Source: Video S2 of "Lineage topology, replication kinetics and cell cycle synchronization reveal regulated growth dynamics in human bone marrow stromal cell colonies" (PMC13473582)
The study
The authors culture primary human bone marrow stromal cells from healthy donors on plastic at very low density (10–20 cells per 35 mm dish). They follow colonies that each grow from one isolated cell by time-lapse microscopy, tracking every cell by hand to build its lineage tree and record division times.

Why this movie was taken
It is a close look at cells of one generation within a single colony. The movie starts with four cousin cells of generation k = 2, the granddaughters of the founding cell. Single panel, phase contrast, grey scale, acquired at 20x; no fluorescent marker and no drug treatment. In this study a cell that becomes bright and almost spherical is in the mitotic rounding phase, which the authors use as the marker of mitosis. Frames are 15 min apart; about 26 distinct images, each repeated many times in the file. No clock or scale bar is visible in the frames seen. The donor, passage and colony are not stated for this movie.

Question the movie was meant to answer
How do the division times of cells of the same generation in one colony compare?

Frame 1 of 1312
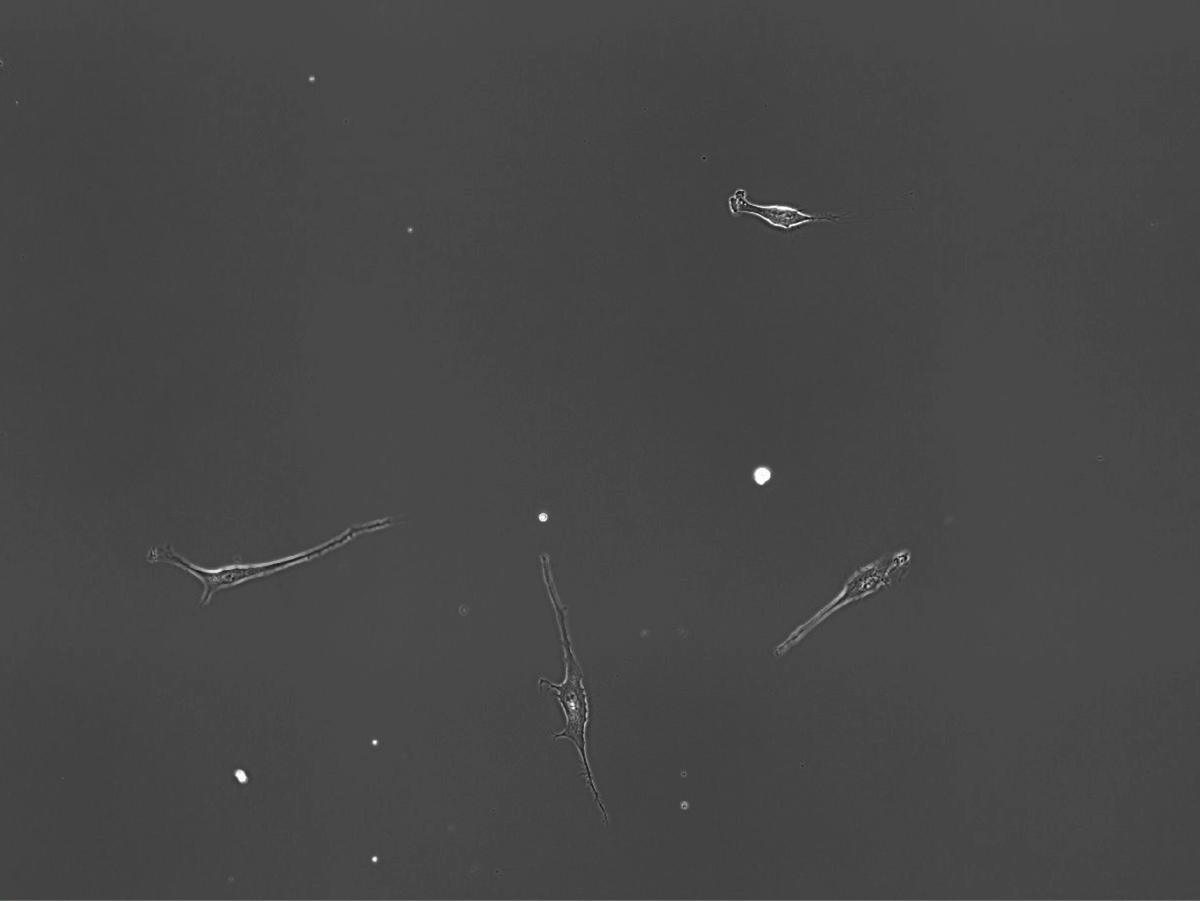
The four granddaughters of one founding bone marrow stromal cell are all in interphase, attached and crawling-shaped, and none has rounded for mitosis. These fibroblast-like cells grip the plastic through integrin adhesions, while actin pushes out the leading edge and myosin pulls in the rear. Here each cell is a slender spindle with one or more long processes. The cell lying apart from the other three has a ruffled, broadened tip at one end and fine trailing fibres at the other, so it is probably migrating toward the ruffled end; its bright margins suggest a thicker, less flattened body.

In other adherent cells, entry into mitosis dismantles most adhesions, and cortical tension and osmotic pressure round the cell, giving the spindle room to work; the daughters then respread. The small, intensely bright bodies between the cells are not counted among the four cousins and are probably debris or dead cells.

Because the cousins share an ancestor two divisions back, their division times test how far cycle length is inherited or drifts apart between relatives. The wide gaps rule out crowding or direct contact as an influence now, though secreted signals could still act. The cells' shapes do not reveal how close each is to division.

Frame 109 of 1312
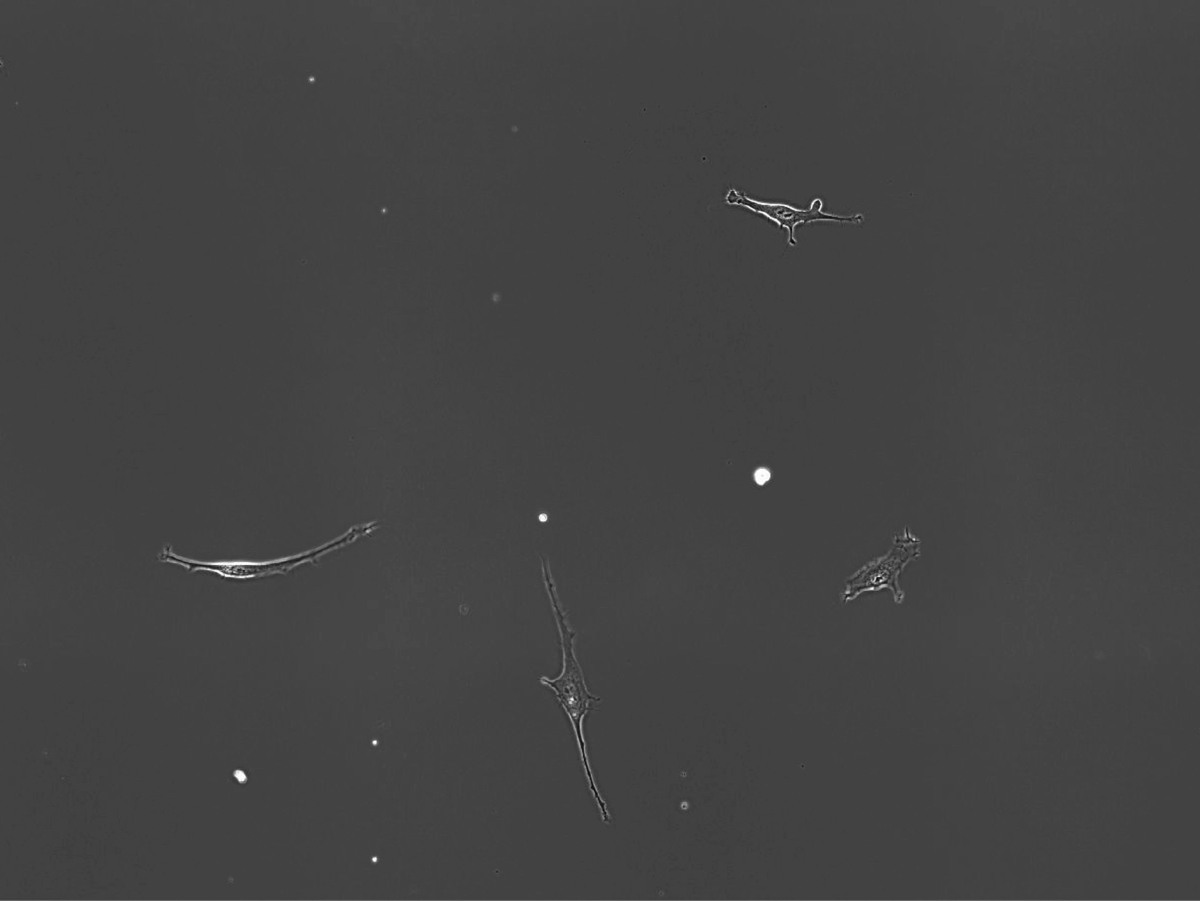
The four cousins are all still in interphase and remodelling their grip on the plastic, and none has become the bright sphere that marks mitosis. The cell nearest the large bright body has lost most of its long tail and gathered into a compact body with short stubs and a spiky, broader far end. Its rear adhesions probably let go and myosin pulled the tail in, all within about one 15-min step. The body is still flat and granular, so this looks like migration rather than mitotic rounding.

The bow-shaped cell has withdrawn its side branch and now spans its two end attachments as a smooth arc. Its brighter body margin suggests thickening, from tension or possibly early pre-mitotic retraction. The fourth cell, between these two, changed little.

The isolated cell has grown side protrusions, one loop-like, and a firmer process where its trailing fibres were. Its ruffled end barely advanced, which weakens my earlier reading of directed migration.

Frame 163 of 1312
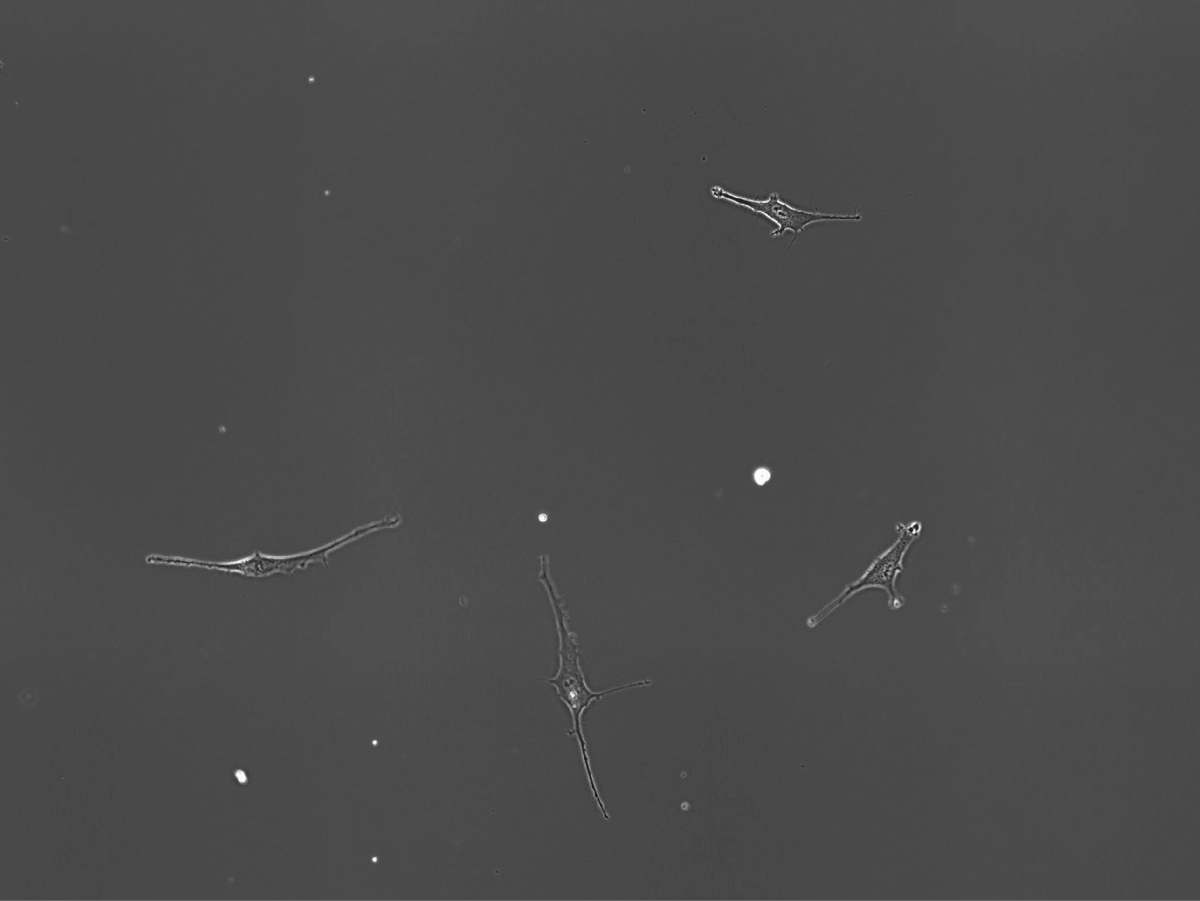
The four cousins are all still in interphase, and over roughly one 15-min step they have extended or reshaped processes rather than letting go of the plastic. The bow-shaped cell has lengthened at both ends, lost much of its bright body margin and put out small ruffles along its convex side. It is flattening and respreading, so my suggestion of early pre-mitotic retraction now looks unlikely.

The cell that had gathered into a compact body has pushed out a long, blunt-tipped process on the side where it had only a stub, while its body narrowed. This fits a cell re-extending after tail release. The middle cell has sent out a new thin side process and shortened the stub opposite it. Actin probably drives these tips forward, with microtubules stabilising the shafts.

The isolated cell has lost its loop and drawn in its side protrusions, but its formerly ruffled end has advanced slightly.

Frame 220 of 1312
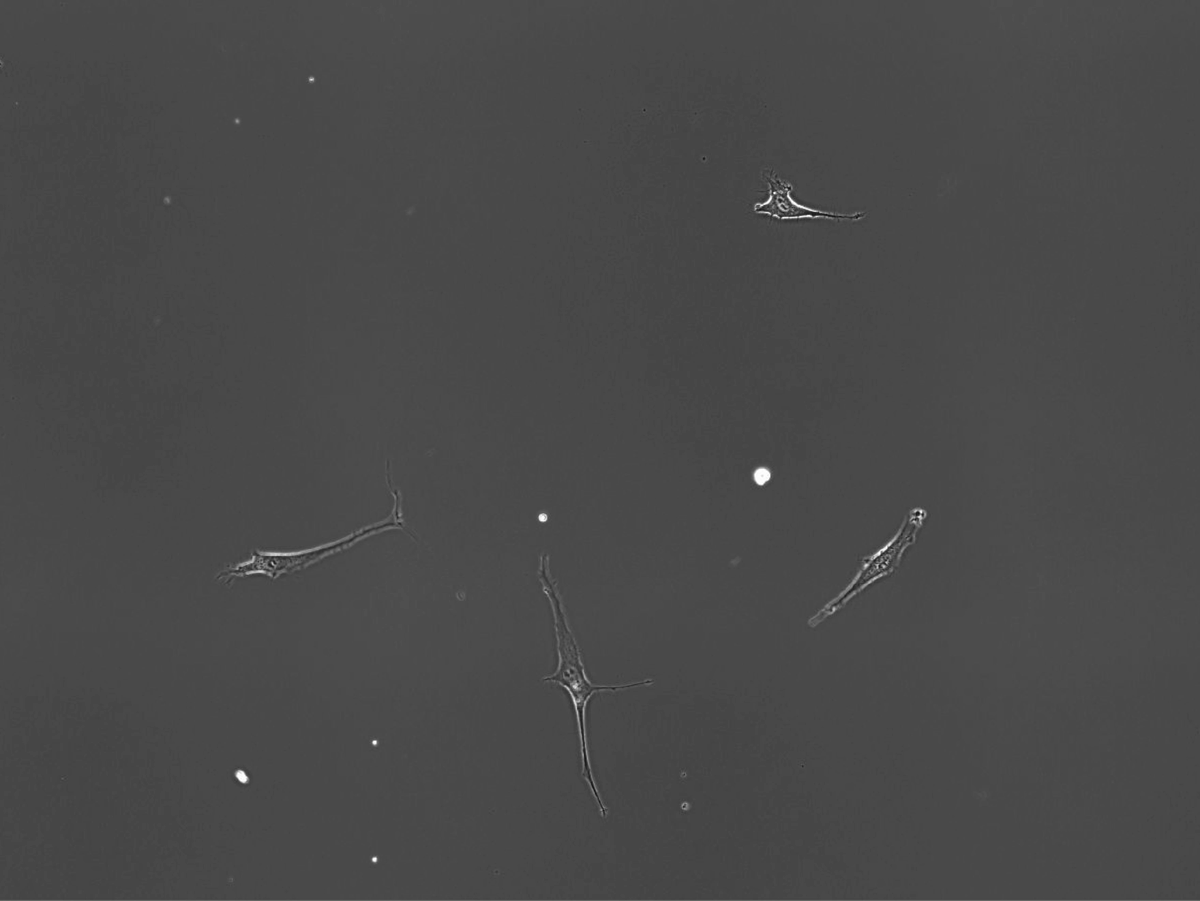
Three of the four cousins have let go of a process within about one 15-min step, but all are still in interphase: they keep long attached arms and a granular body, and none has become a sphere.

The bow-shaped cell has pulled in much of its outer arm, leaving a short spiky end that probably bears retraction fibres. Its nucleus has shifted toward the opposite end, where a thin new branch turns off at a sharp angle. This looks like myosin-driven tail release coupled to a new front.

The isolated cell has withdrawn the arm whose tip had just advanced, so that tip was not a lasting leading edge. A ruffled, spiky protrusion now rises from its flank, probably driven by actin, while the opposite thin arm holds.

The cell near the large bright body has resorbed its blunt side process and become a two-ended spindle. The middle cell barely changed, showing that relatives remodel on independent schedules.

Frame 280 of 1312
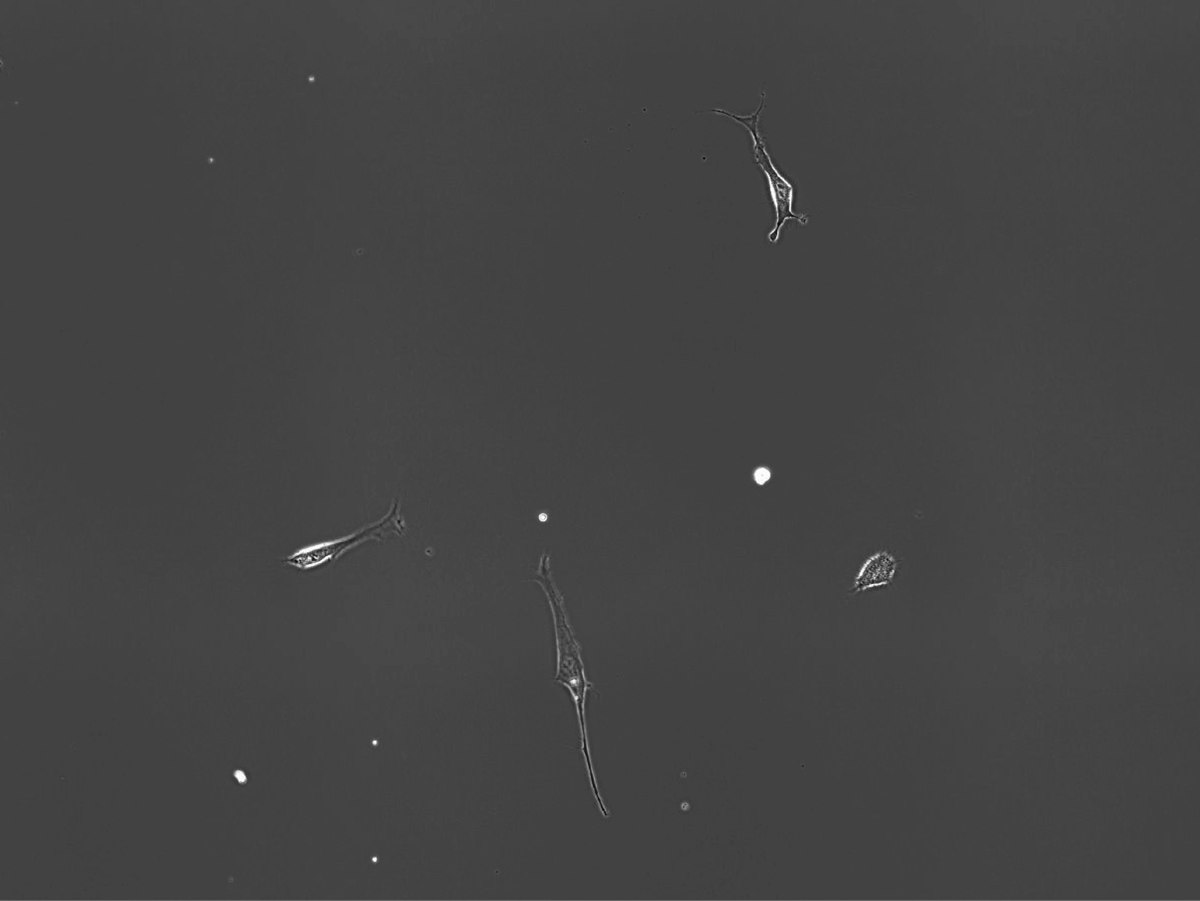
All four cousins are still in interphase, but one may be approaching division. The cell near the large bright body has lost both arms within about one 15-min step, becoming a compact oval with only a small ragged tail. It could be beginning mitotic rounding, but it is still granular and not a bright sphere, and it gathered up once before and then re-extended, so simple contraction after release is equally possible.

The isolated cell has repolarised: its flank protrusion has grown into a long, fork-tipped arm while the thin arm that had held is now a knob-ended stub. Actin growth there and myosin-driven retraction opposite have turned its axis nearly a right angle.

The bow-shaped cell has released its spiky end and drawn its thickened body toward the forked end. That supports tail release, but the fork shows little advance. The middle cell has resorbed its long side process to a stub, leaving its two main arms anchored.

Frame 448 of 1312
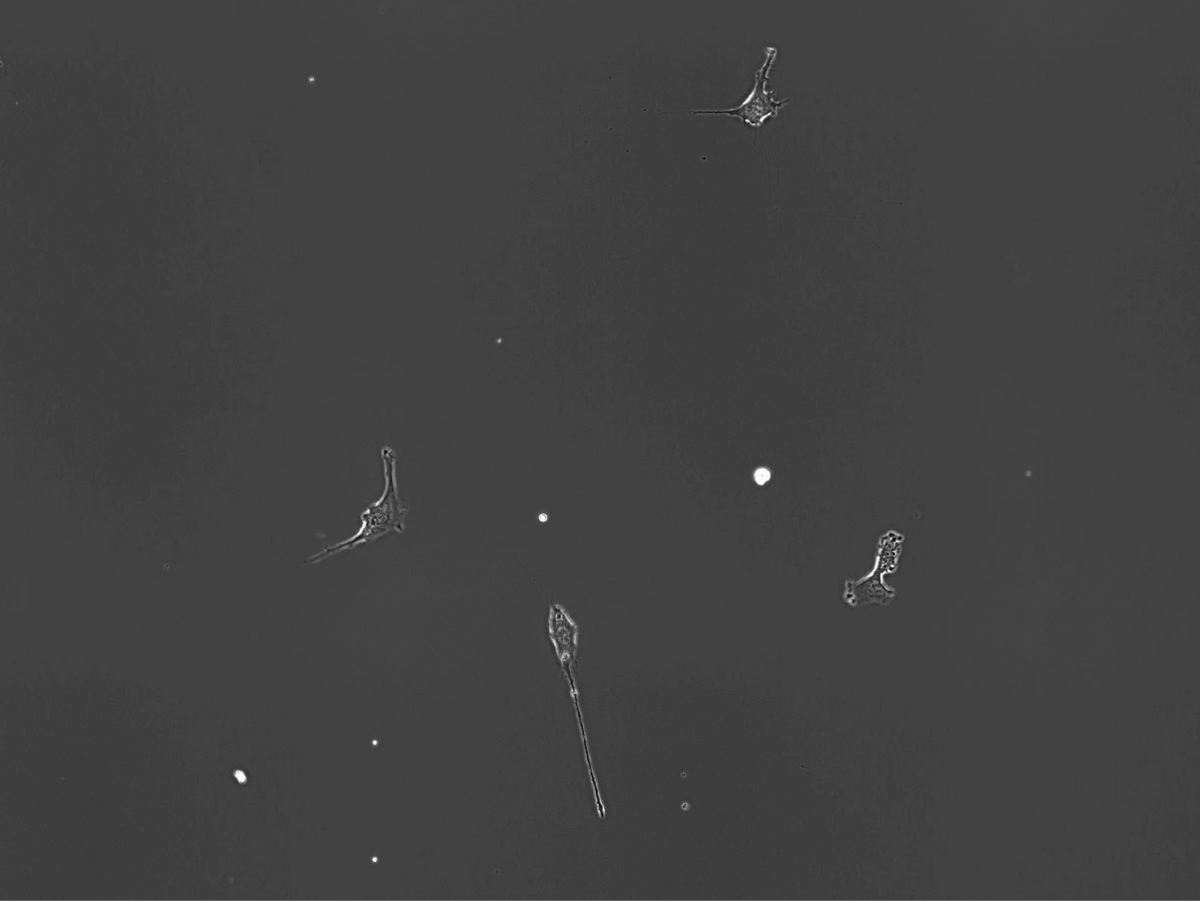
The cell near the large bright body has divided, the first of the four cousins to do so. Its compact oval was therefore the start of mitotic rounding, not tail release. It became a sphere with a bar across its middle, probably chromosomes aligned at metaphase, then pinched into two bright lobes along an axis roughly perpendicular to that bar. The two daughters are now flattening and pushing out knobby, ruffled edges, probably as integrin adhesions re-form. They still touch at a narrow neck, so abscission may be incomplete. Rounding to respreading took about three 15-min steps.

The other three remain in interphase, so the cousins' division times already differ. The isolated cell released its rear and moved its body up to the forked end, and the bow-shaped cell's fork grew an arm that its body followed; both now support forward migration. The middle cell has just lost its upper arm and become compact above one long anchored tail, which could be early rounding or simple retraction.

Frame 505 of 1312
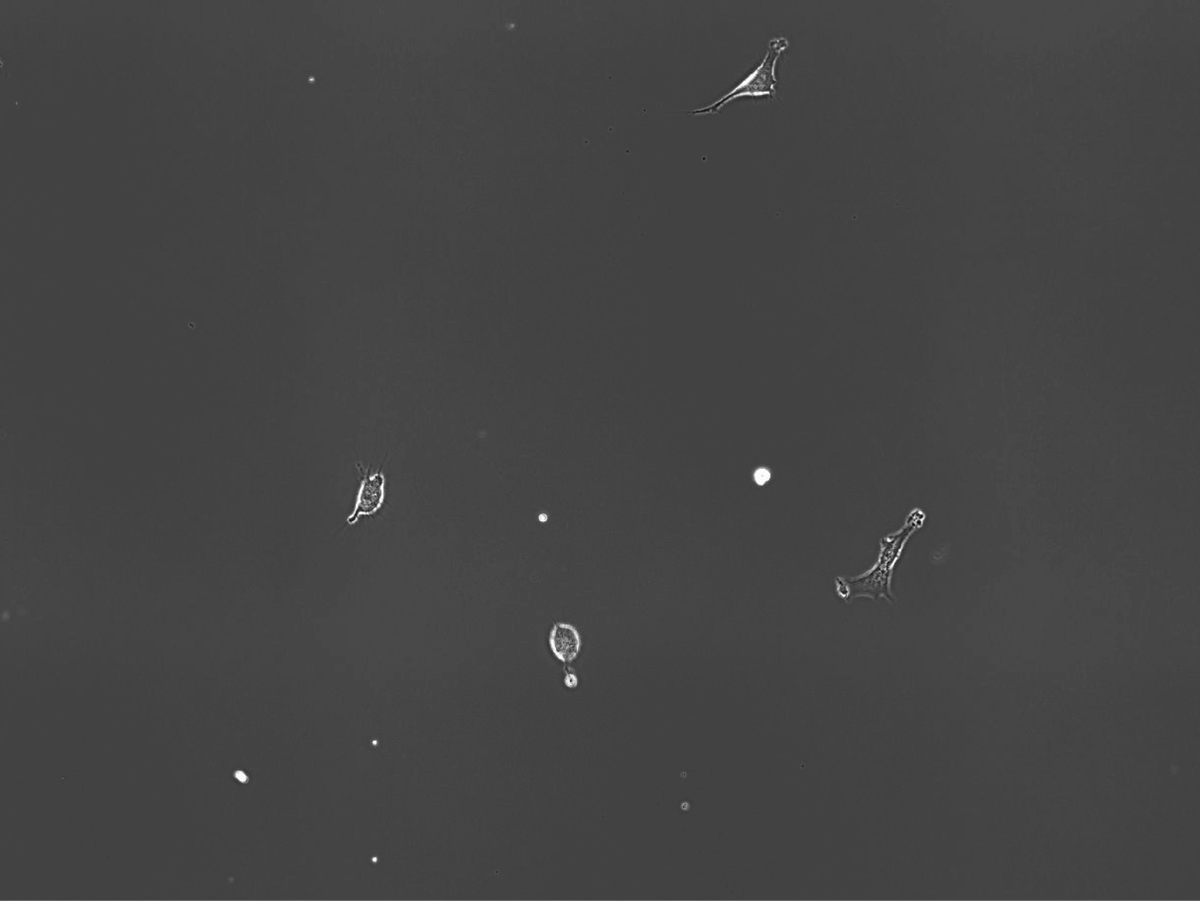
Two more cousins are probably entering mitosis almost together, within about one 15-min step. The middle cell has withdrawn its very long tail and become a smooth, thick-rimmed oval, with the tail's remnant balled into a knob on a thin neck. The bow-shaped cell has lost both long arms and gathered into a compact body with one stub, leaving fine retraction fibres stretched to its former adhesion sites. The first cousin passed through a similar oval before dividing, so adhesion disassembly and rising cortical tension are likely in both. Neither is yet a bright sphere, though, so simple contraction remains possible.

The first cousin's daughters are moving their outer ends apart while flattening, each with a knobby tip, probably a new leading edge. No clear gap separates them, so a bridge may persist.

The isolated cell remains in interphase: it has resorbed its flank ruffles but keeps two anchored arms. If both rounding cells divide, three of the four cousins will have divided close together.

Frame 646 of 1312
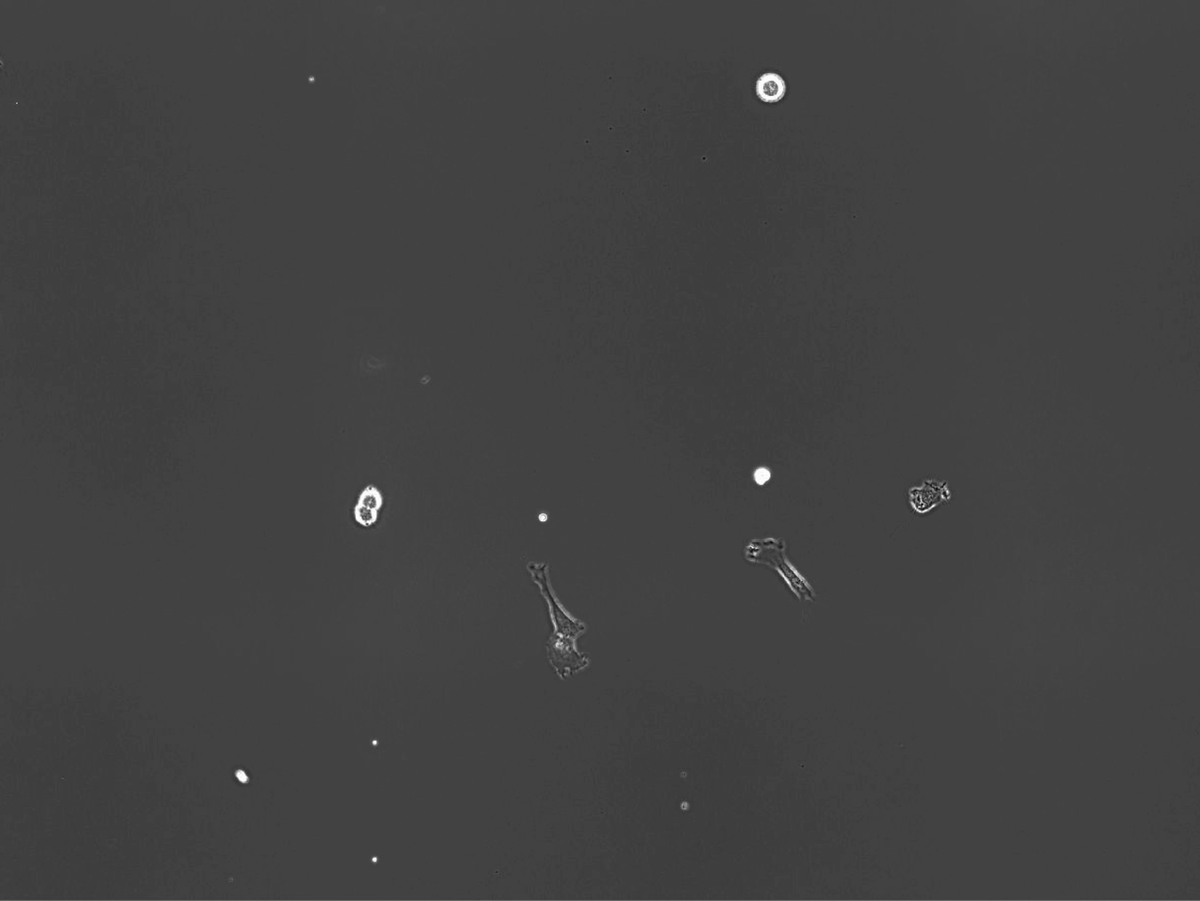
All four cousins have now entered mitosis, each in its turn. The middle and bow-shaped cells were indeed rounding at the last note. The middle cell cleaved first, into two bright lobes, and its daughters have already flattened into broad, ruffled sheets with one long arm, though no boundary between them is clear. The bow-shaped cell ran about one 15-min step behind: it became a bright sphere and is now pinched in two, probably by an actomyosin ring.

The isolated cell shed its long arm, then its remaining processes, and is now a bright sphere, so it is the last to round, about 75 min after the first cousin was a sphere. All four descend from one founding division, so this closeness means that the mother's cycle plus the cousin's own cycle sum to a similar time in each line. Inherited cycle speed could produce that; in other mammalian lineages cousins' cycle lengths are correlated (PMC7018508). Shared medium or secreted signals could contribute too, and the cousins' births were not filmed.

The first cousin's daughters crawled apart, stretching the bridge to a thin thread that has since gone, so abscission is probably complete. One is now compact and ruffled; the other has a fan-shaped front and has turned away from their shared axis.

